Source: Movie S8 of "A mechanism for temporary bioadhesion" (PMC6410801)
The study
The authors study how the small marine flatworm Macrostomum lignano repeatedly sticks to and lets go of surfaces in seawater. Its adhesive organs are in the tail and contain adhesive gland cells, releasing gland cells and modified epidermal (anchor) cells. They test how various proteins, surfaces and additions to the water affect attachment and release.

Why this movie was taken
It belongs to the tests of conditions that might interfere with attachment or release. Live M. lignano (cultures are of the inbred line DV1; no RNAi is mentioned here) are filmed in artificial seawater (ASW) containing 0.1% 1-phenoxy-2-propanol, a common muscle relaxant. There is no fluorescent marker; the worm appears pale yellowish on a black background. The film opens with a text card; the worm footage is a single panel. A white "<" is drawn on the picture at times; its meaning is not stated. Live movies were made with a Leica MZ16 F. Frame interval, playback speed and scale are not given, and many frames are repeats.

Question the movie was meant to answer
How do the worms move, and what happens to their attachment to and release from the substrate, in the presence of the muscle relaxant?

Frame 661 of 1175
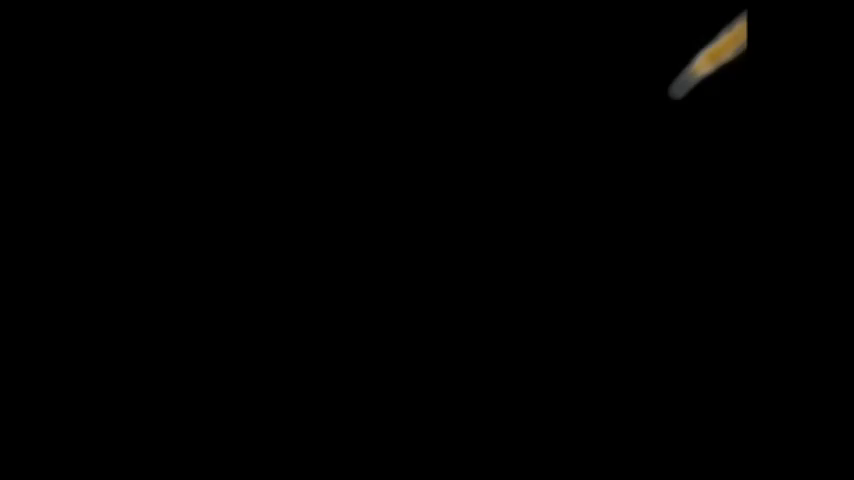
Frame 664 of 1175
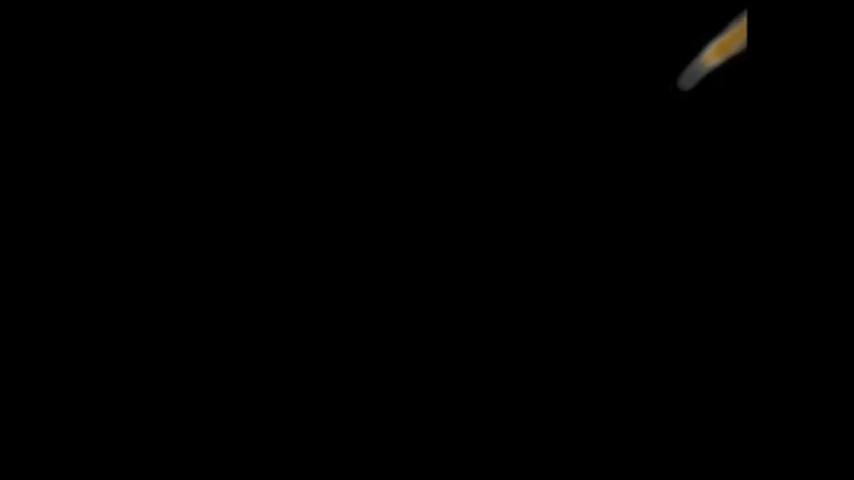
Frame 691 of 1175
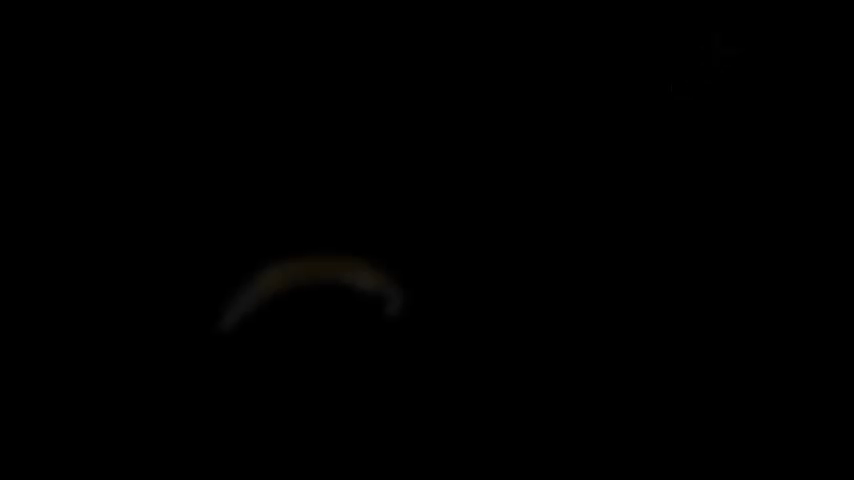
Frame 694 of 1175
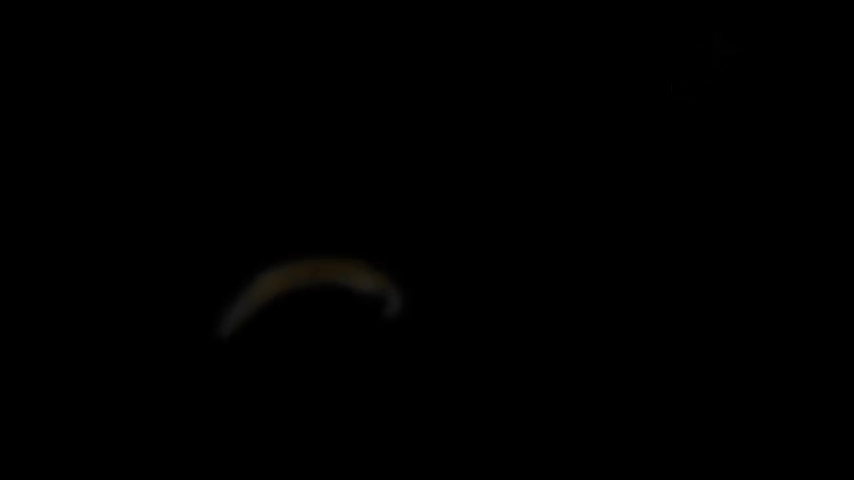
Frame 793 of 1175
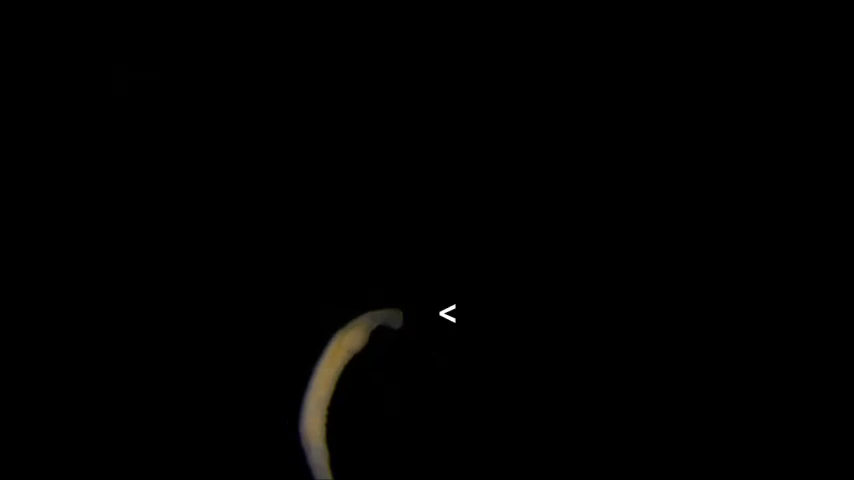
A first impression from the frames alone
The third worm's attached plate turns nearly in place with its body. Seen: the hooked tail end points inward at 691-703, and the blunt edge faces outward by 748-793, while the body swings about 60 degrees. The tip remains within a small area, though a slight early shift is possible. A rigid bond across the whole horseshoe of organs would resist such rotation. Inference: the worm may pivot on a few organs at one corner, organs may release and re-stick in turn, or soft tissue may twist above intact bonds. The summary raised this; the near-equal rotation of plate edge and body favours turning at or close to the contact over a twist higher up the tail.

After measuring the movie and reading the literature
Held flatworm tail swivels about one point
In two of the four attachments marked in this film, both by the same muscle-relaxed flatworm, the whole visible tail end turned with the body about one nearly fixed point (by about 155 and 75 degrees) while the worm stayed held, but which glue organs touched the glass cannot be seen.

What cannot be tested comes first: Movie S8 resolves no single organ and no footprint was stained, so which organs held the worm is inference.

What is seen is a held tail that turns. The plate carries about 130 adhesive organs in a horseshoe (PMC4016567), and whole arcs appear in the source's footprints. In the third clip the visible tail end of one relaxed worm turns about 155 degrees between frames 705 and 937 while a point at its convex corner stays within about 1 pixel rms. Marked attached again, it turns 73-76 degrees about a second point. That is 2 of the 4 attachments marked in the movie, both by 1 of 3 worms. Synthetic turns are recovered to about 0.4 pixel, and the same worm when free has no fixed point. Held, its tail moves 22-31 times more slowly and its body turns about three times more slowly. The first reader's observation therefore holds, and continues beyond their last frame.

The other attachments narrow it. Worm 1 turned its plate only 9-12 degrees for about 19 degrees of body; worm 2 hardly turned at all and is no test. In Movie S7, in magnesium chloride, a held tail turned about 105 degrees for about 144 of body, near one point, but its outline changes, so folding or roll is mixed in. In S1 the plate edge stays nearly still through a 33 degree body swing, with some weak registrations.

The best reading is a small patch of contact at one side acting as a swivel, helped by S6, where corners are marked as contacts and organs are said to be used in turn. Several results go against it: the second pivot lies outside the visible tip, which would suit a short strand that the black background could hide; the plate turned 19-20 degrees, with its centre shifting, just before release while the body barely moved; and partial turning in worm 1 and S7 would suit soft tissue twisting above fixed bonds.

The text passages and Figures 2, 5, 6 and 7 that I opened do not describe or plot a held plate turning; S8 is cited only for unaltered adhesion and release. The nearest known case is the barnacle cyprid, whose antennule twists about 70 degrees over intact contacts. What remains new is a measured large swivel in one flatworm. Filming the plate through glass during a swing, with the footprint stained afterwards, would separate a spot, a rotated series and an intact arc.

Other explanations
1. A short secreted strand or tether (about 15%). For: second pivot several px beyond the visible tip. Against: no strand in the averaged image, though black background and codec would hide one; first pivot is on the tissue edge.
2. Soft tissue twisting above bonds that stay put (about 15%). For: cyprid setae keep contact through about 70 deg of twist (PMC3708932); worm 1 and S7 turn the plate less than the body. Against: the visible plate to its edge turns rigidly through about 155 deg, and the S1 edge stays still.
3. Organs releasing and re-sticking in turn (about 12%). For: slow tip creep; the late centre shift. Against: one point stays within about 1 px rms; a similar partial turn in S7, where worms are said to be unable to release.
4. Roll or unfolding of the tail out of plane (about 8% for S8; likely contributes in S7). Against in S8: one in-plane transform fits each step with low residual and contour and grey fits agree. Roll was not simulated.
5. Not held, merely circling: rejected; the same measure on the free worm finds no fixed point, and the tail departs abruptly after release.

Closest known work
Nearest opened: PMC3708932 (passages): a barnacle cyprid uses a temporarily attached disc as a pivot, and an antennule twists about 70 deg with setae keeping contact before peeling. Same: turning about a temporary bond. Differs: single disc on an appendage, arthropod, twist above intact contacts, ended by peeling.
PMC6410801 (source, passages): sequential organ use (S6), fixed edge (S1); no rotation described.
PMC4016567 (passages): about 130 organs in a horseshoe, attachment counts; no pivoting in those passages.
PMC8621496 and PMC6745481 (passages): anatomy and footprints; no pivoting in those passages.
Left as new: a measured large swivel of the held tail plate in one M. lignano. Literature search was limited to openly licensed titles and abstracts.

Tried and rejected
Skeleton tip tracking was too noisy for a pivot; replaced by rigid registration. Clip 2 first failed for lack of keys, then was measured: almost no turn, so no test. S7 skeleton test failed in its second clip; registration then gave a partial repeat with shape change. Worm 1 gave only 9-12 deg of plate turn. Faint-strand search found only codec-level signal and cannot exclude a strand. First crop missed the tail. The claim that S7 was no repeat and that the swivel might be specific to the relaxant was dropped.

